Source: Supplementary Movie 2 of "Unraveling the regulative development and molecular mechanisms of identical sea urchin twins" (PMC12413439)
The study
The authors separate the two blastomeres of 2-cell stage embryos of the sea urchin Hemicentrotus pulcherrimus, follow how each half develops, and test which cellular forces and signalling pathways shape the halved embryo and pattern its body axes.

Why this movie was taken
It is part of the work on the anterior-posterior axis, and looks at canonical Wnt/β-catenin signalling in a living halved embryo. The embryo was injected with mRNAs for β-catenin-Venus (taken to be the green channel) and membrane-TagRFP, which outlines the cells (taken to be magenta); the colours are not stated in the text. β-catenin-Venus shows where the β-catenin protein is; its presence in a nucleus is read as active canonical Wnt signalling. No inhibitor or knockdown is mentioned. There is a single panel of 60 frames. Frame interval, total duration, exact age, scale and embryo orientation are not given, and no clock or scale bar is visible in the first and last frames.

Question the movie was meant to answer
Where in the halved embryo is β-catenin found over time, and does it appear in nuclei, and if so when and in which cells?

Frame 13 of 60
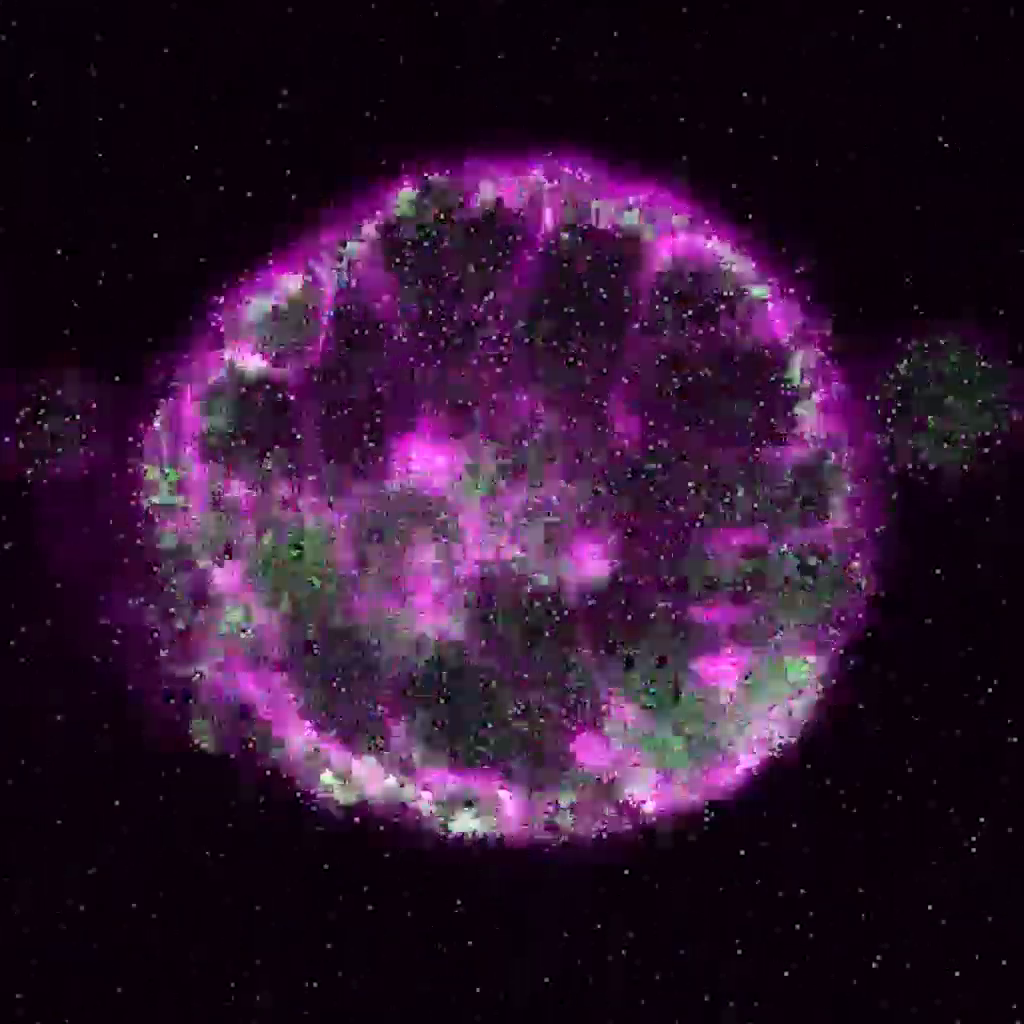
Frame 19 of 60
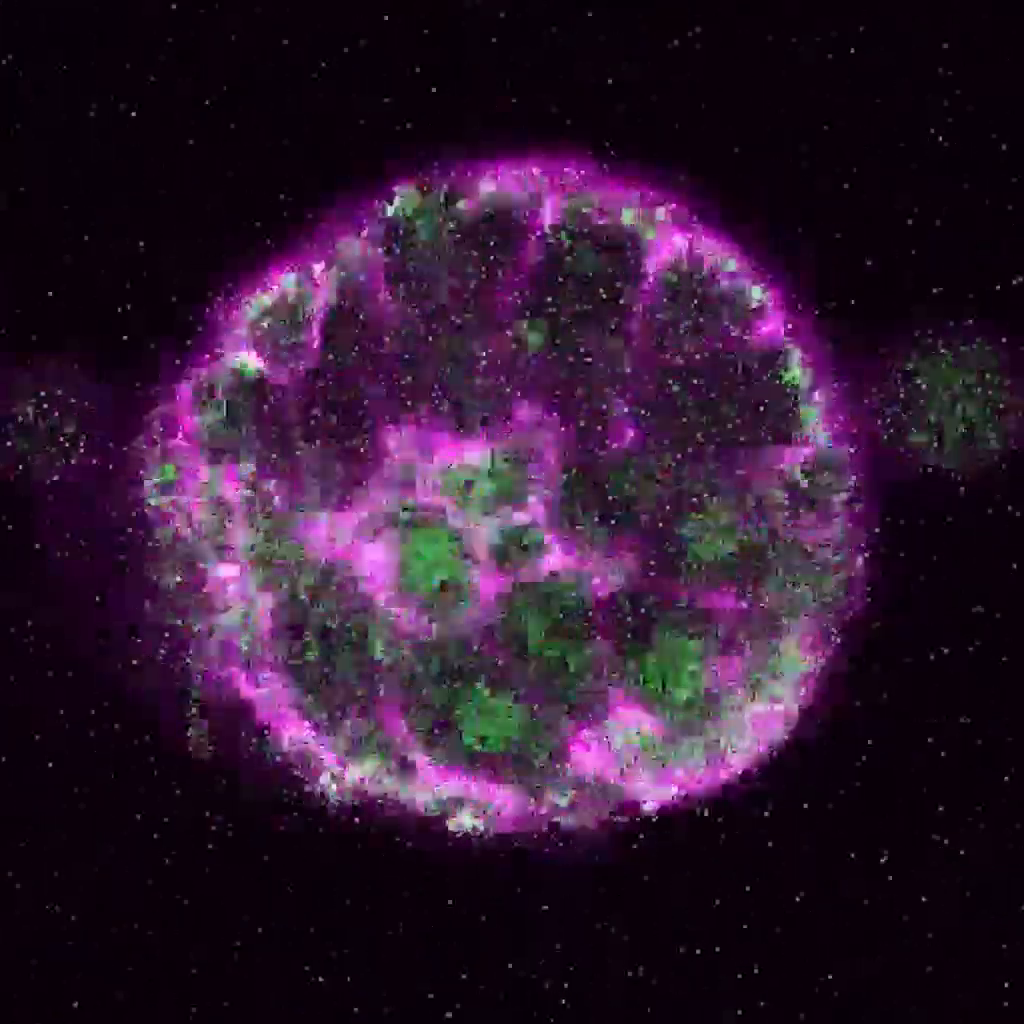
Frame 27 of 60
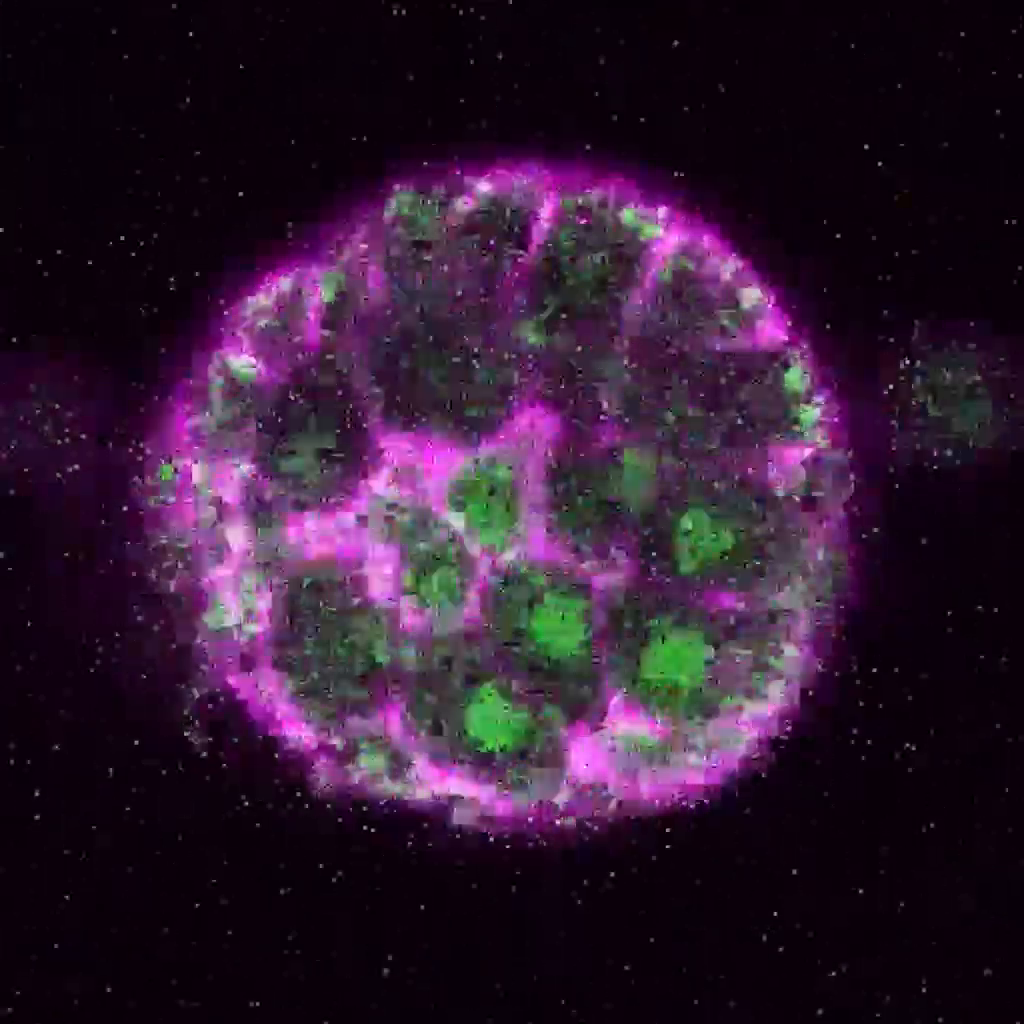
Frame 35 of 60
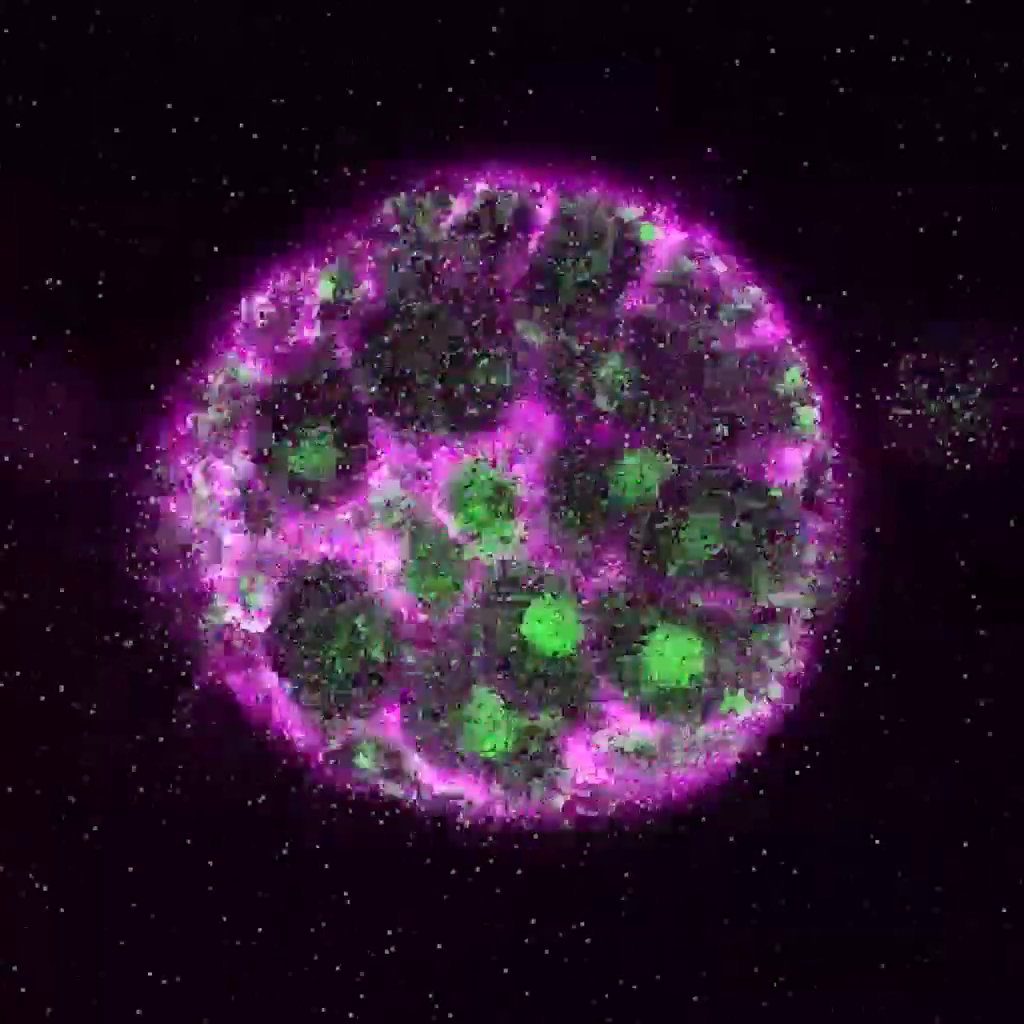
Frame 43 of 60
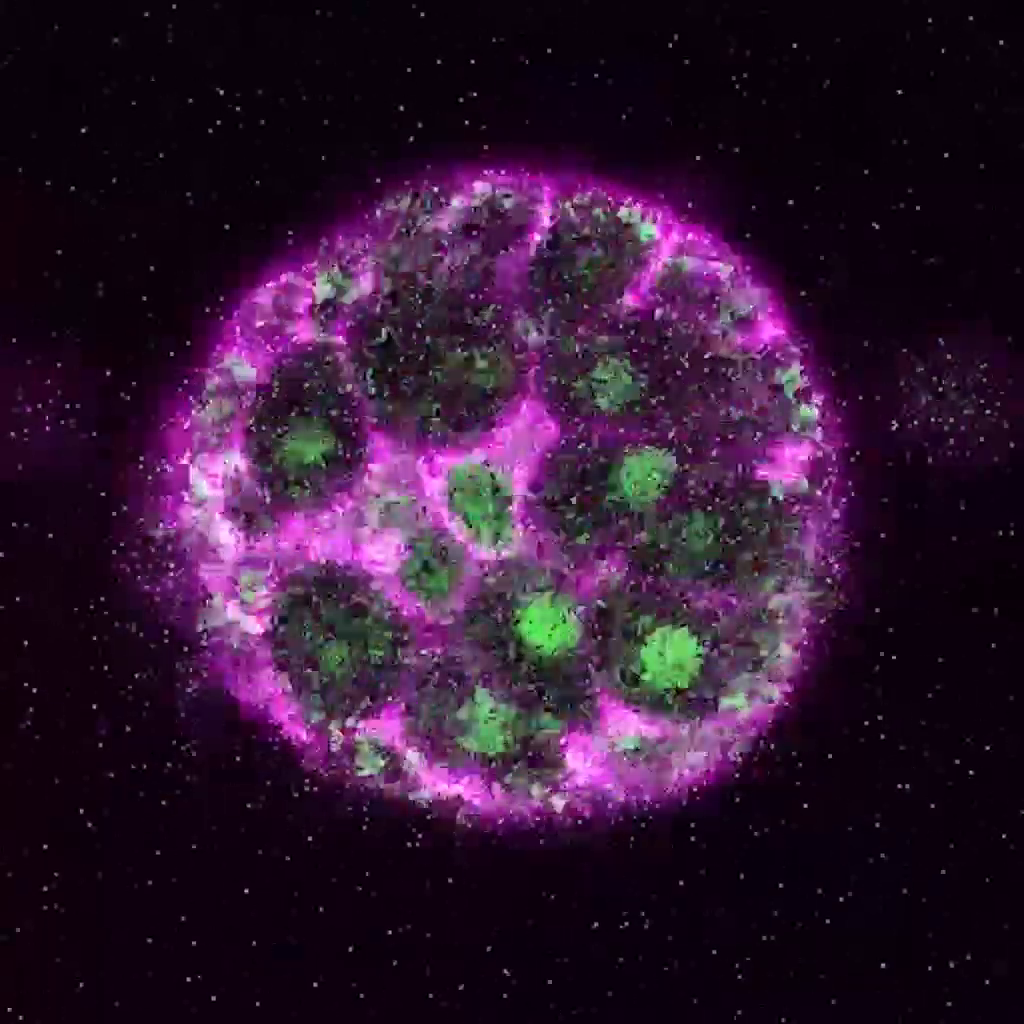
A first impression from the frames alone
Nuclear-sized β-catenin appears in a staggered spatial order, like a spreading front. Seen: compact β-catenin-Venus first condenses in two lower marginal cells (about frames 14-19). It then appears in the cell beside the central group and one along the side (about 19-24), then in the next cell along and the opposite flank (about 26-33), and last in a cell among the wide ones (about 35-43). The notes treat these as separate gains; together they look ordered outward from the brightest cells. Inference: short-range Wnt relay, a metachronous wave of mitotic exit and re-import, or nuclei entering a slowly tilting plane could each give this order. A relay would mean the half embryo extends its Wnt domain instead of only keeping an inherited one.

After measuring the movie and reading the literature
Upper nuclei gain β-catenin later; front unproven
In one half sea urchin embryo two upper nuclei light up with β-catenin later than two lower or side nuclei, as the paper's own figure already indicates, but a signal spreading cell by cell is not shown: the optical slice is changing and the order fades when the signal is measured as a ratio.

The tests that would name a cause cannot be run here: there is one plane, no DNA marker and no Wnt block. The order test that can be run does not hold up.

After the half embryo has closed, compact β-catenin-Venus spots appear. Seven of seven tracked outer nuclei gain contrast, starting between about frames 12 and 27. The robust part is narrow: two upper nuclei, E among the wide cells and F on the opposite flank, start after two others, C at the lower margin and Gr on the right flank, at all 12 combinations of threshold and measure. A, B and D change places with the measure.

On plain contrast, onset follows height in the image (rho 0.68-0.96) better than distance from the first cell (0.50-0.82). On the nucleus/surround ratio neither holds (0.45-0.63 and 0.36-0.51, none significant). Two central nuclei, first left out, come on early and weaken the trend over nine nuclei to 0.54-0.68, though their tracks are poor. C's nearest tracked neighbour, A, starts after two farther cells. Nineteen of 150 empty positions also passed the lower threshold, so single frames should not be trusted.

The section changes in the same window. The outline shrinks 14%; the membrane pattern matches its later form at 0.40 at frame 17 and 0.90 at frame 37; green outside nuclei rises in both halves. F's round profile appears with its nucleus. Against slicing as the whole story, C, E and F lie in settled surroundings at onset, membrane settling does not predict onset, and six of seven ratios reach 3 or more. I infer some real gain with an order shaped largely by geometry; mitotic timing is open.

The paper already holds the reliable part. Fig. 3j-l shows this embryo at 0, 100 and 200 minutes and stars three animal-half nuclei that match D, E and F. Text, review file and Fig. 4b describe or draw neighbouring cells gaining signal from the posterior side. Supplementary Figs S1-S13 contain no further β-catenin imaging by their text, and Methods give no plane or interval for it. In whole urchins the nuclear β-catenin-Venus domain grows from about 80-90 to 160 cells (PMC11661853), and a posterior-to-anterior Wnt-dependent wave is known (PMC3545869).

What remains new is a set of onset frames from one embryo, too fragile to claim a front. The other movie lacks β-catenin and cannot test it.

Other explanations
(1) Ordered posterior-to-anterior gain, relay or not, about 15%. For: plain-contrast order over 7 nuclei (rho 0.68-0.96) runs along the authors' axis; C59 gave 7/16 foxQ2 relocation failures in the paper. Against: ratio order not significant; adding 2 central nuclei weakens it; n = 1 embryo. A neighbour relay is less likely still (about 5% within this): A lags farther cells.
(2) Genuine gain at differing times without spatial order, about 15%. For: 6 of 7 ratios rise and persist; nuclear timing varies between cells in culture (PMC5161448). Against: one plane, section changing.
(3) Staggered mitotic exit and re-import, about 12%. For: A, B and C begin as diffuse discs and become compact. Against: no chromosomes or clear cleavages seen; no DNA marker. Cultured cells showed no cell-cycle pattern (PMC5161448), which does not test re-import here.
(4) Compression/display alone, about 3%. Early frames are blocky and texture changes at frame 32, but nuclei persist at fixed cells and are in the published panels.

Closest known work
Nearest: PMC12413439 (source, opened). Same embryo; late animal-half nuclei are starred. Left over: only onset frames per nucleus, whose order is not robust.
PMC11661853 (opened): whole P. lividus, β-catenin-Venus domain stays at about 80-90 vegetal cells and grows to about 160 at 12-12.5 h. Same reporter type, expanding domain; fixed stages, whole embryos, vegetal fates only.
PMC3545869 (opened): posterior-to-anterior Wnt1/Wnt8-dependent re-specification wave in whole embryos; same direction, but later phase via Fzl5/8-JNK and not a nuclear β-catenin wave.
PMC5161448 (opened): variable timing in cultured cells, no cell-cycle pattern.
PMC9521734 (opened for 'catenin'): reference list only. PMC3835408, PMC12550998, PMC6955209: abstracts only.

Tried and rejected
Distance-from-first-cell order: weaker than vertical on contrast, not significant on ratio. Vertical order: lost on ratio. Dim-nuclei-detected-late bias: rejected (onset against final brightness rho -0.11 to 0.29, n.s.). Membrane settling as sole predictor: not significant. Pairwise distance/onset correlation 0.67: not used, pairs not independent. Synchronous red rise in nuclei after frame 30: not used, bleed-through and video colour coding cannot be separated. J (lower left) was not reliably tracked; H and I first left out, then added with caution.

